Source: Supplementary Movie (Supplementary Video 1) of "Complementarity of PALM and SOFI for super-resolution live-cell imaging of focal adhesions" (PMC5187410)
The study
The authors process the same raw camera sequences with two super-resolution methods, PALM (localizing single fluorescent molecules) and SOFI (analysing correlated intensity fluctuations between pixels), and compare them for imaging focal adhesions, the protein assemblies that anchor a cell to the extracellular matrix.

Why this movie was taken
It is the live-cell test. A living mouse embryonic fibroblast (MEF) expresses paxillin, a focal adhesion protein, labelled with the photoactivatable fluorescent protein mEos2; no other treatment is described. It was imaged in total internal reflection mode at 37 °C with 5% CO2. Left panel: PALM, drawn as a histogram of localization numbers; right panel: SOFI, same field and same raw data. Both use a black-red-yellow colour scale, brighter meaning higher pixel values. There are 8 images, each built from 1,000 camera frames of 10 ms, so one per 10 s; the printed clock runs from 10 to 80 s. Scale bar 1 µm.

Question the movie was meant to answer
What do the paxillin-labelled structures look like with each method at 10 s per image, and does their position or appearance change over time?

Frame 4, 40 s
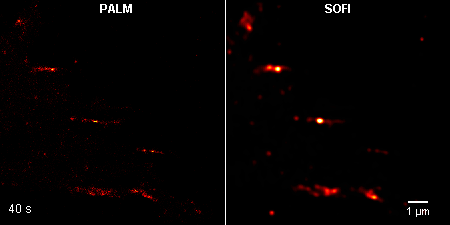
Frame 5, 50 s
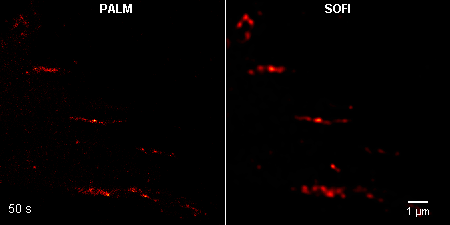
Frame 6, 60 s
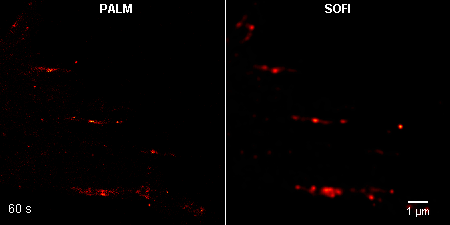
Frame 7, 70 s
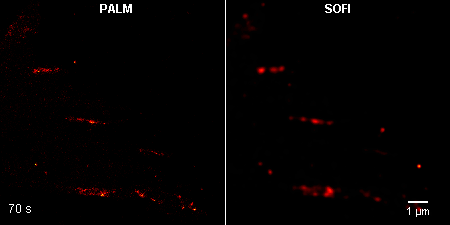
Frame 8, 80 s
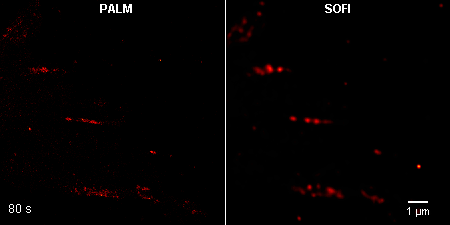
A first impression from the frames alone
One assembly opens from a compact focus to a ring, a line and then a scattered patch, while its neighbours hold. Seen: paxillin is a dense focus with short branches to 40 s, a loose ring or arch at 50 s, a thin oblique line plus patches at 60 s, and a scattered field at 70-80 s, in both reconstructions. The elongated adhesions 2-3 µm away keep their places and axis. Established: adhesions can disassemble within minutes when tension, actin linkage or kinase signalling changes. Inference: this is the only structure with a one-way change of form, so it was probably released locally, perhaps because it was not under the shared tension axis. Sampling alone should not relocate the signal progressively.

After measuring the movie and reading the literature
One adhesion patch scatters while its neighbours persist
In one living mouse fibroblast, one compact spot of the adhesion protein paxillin loses its dense core over about a minute while a diffuse patch appears just inward of it, and four nearby elongated adhesions keep their form; why this happens was not tested.

What fails first. A ring newly opening at 50 s is not supported: a test that finds 18 of 18 synthetic rings also flags 10-30 s and does not flag 70-80 s. A loop-like layout is there from the start, and the arch at 50 s may appear only because the bright focus fades. The 60 s line was not tested and falls on the sparsest image. The neighbours keep form and axis but not place: FA1 slides at the speed the authors published. FA4b's densest spot also halves. The cause cannot be tested, because there is no actin, membrane or tension readout.

What stands is one event in one cell: the strip is the only one of five scorable adhesion regions to lose compactness. At 10-20 s about a third of its localizations lie within one 200-nm-radius disc; at 70-80 s only about a ninth (exact p = 0.0006). This holds for all 12 choices of box and radius and when each pixel is capped at three counts. A stationary blinking model does not reproduce it even with strong clumping, and the same test finds no dispersal in the other regions. Choosing the brightest initial spot everywhere gives ratios of 0.50-1.01 in neighbours against 0.27 here. A weaker tile-shuffle null supports it only modestly.

The signal does not simply vanish. The strip's count is flat while four other regions lose 18-30%, and signal outside the core rises, mostly at 70-80 s, just down-left of it. That the same molecules spread is inference: new recruitment, new activation or membrane settling closer to the glass would look alike.

The best explanation is local disassembly or remodelling of a small marginal adhesion, about 0.6. Membrane height is the main rival, about 0.2. An adhesive actin wave is less likely, about 0.08: such waves occur infrequently in primary MEFs, but are larger and always propagate. Light damage is a possible trigger. Release of tension is untested.

The passages read in the source paper do not report this. Fig. 4a shows it only within an eight-image sum, and the kymographs follow FA1 alone. The nearest paper opened describes routine paxillin adhesion disassembly at one image per minute; the closest live-PALM study could not be opened. This is a new case of a known kind. Imaging paxillin with actin and interference reflection would decide between the readings.

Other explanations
1) Height change in the evanescent field (part of the strip peels, part settles). Decisive test, a membrane or interference-reflection channel, cannot be run. For: late gain is broad and diffuse; capped density at lower left rises 0.31 to 0.65 from 50 to 80 s. Against: strip total does not fall and a focus fades within 0.5-1 µm of ground that brightens. About 0.2.

2) Ventral adhesive actin wave or podosome-like ring. No actin channel. For: paxillin joins such waves, which occur infrequently in primary MEFs (wave speed 1.6±1.1 µm/min in U2OS; PMC3206032); the gain lies about 0.7 µm down-left of the old focus. Against: those waves are >1.5 µm², always propagate and lack ring form; here the patch starts dense and the ring-like layout does not grow (present at 10-30 s, absent at 70-80 s). About 0.08.

3) Sampling or blinking of a fixed distribution. Against: checks (p=0.003 even at Fano 12). The tile-shuffle null is weaker. About 0.03.

4) Stage drift or bleaching. The bright spot near FA1 stays within about 1.5 px to 70 s; it could not be located at 80 s. Neighbours do not disperse. About 0.02.

5) Photodamage as trigger. For: 405 nm activation (0.6 mW); 405 nm is the most damaging line in live localization microscopy (PMC4611486). Against: other adhesions persist; TIRF lowers exposure. Not separable from the best explanation; the local dose is unknown.

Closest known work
Nearest opened: PMC3136503, TIRF of EGFP-paxillin in NIH 3T3 fibroblasts. Same: routine paxillin adhesion disassembly, with 27% of adhesion deaths within 5 µm of the edge. Differs: one image per minute, rates only from adhesions tracked at least 20 min, mean disassembly 0.020/min, diffraction-limited. Left as new: only the 10 s view of one adhesion's core fading while local count stays flat.

PMC5187410 (source, opened): same movie; reports FA1 sliding, not this.
PMC3460167 (opened): GFP-paxillin aggregates in ATP-treated osteoblasts break down in about 101 s. Same: minute-scale loss. Differs: stimulated, mostly dorsal protrusions.
PMC3206032 (opened): adhesive F-actin waves recruiting paxillin. Differs: larger, propagating, minutes long.
PMC4854873 (opened): review of adhesion videonanoscopy; the passages read describe no such event.
PMC4611486 (opened): 405 nm photodamage; bears on cause only.
Not opened: PMC5765046 (podosome rosettes) and PMC6639384 (about 40% of paxillin stably bound; abstract).
Shroff et al. 2008 (PMC5225950), live PALM of adhesions, is not in the open collection; its movies may show similar remodelling.

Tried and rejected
Ring fit 1 locked onto dark ground outside the strip; ring fit 2 missed synthetic rings in 3 of 3 trials; both discarded. Ring fit 3 found 18 of 18 synthetic rings but also flags 10-30 s and not 70-80 s, so a ring newly opening at 50 s is rejected as unsupported. The 60 s line was not tested. Tile-shuffle null is the weakest support. FA3 dropped as unscorable. SOFI intensity not used as evidence: it falls in the strip and in every adhesion. Subsampling, blinking, drift, bleaching and regression to the mean rejected as sole causes.

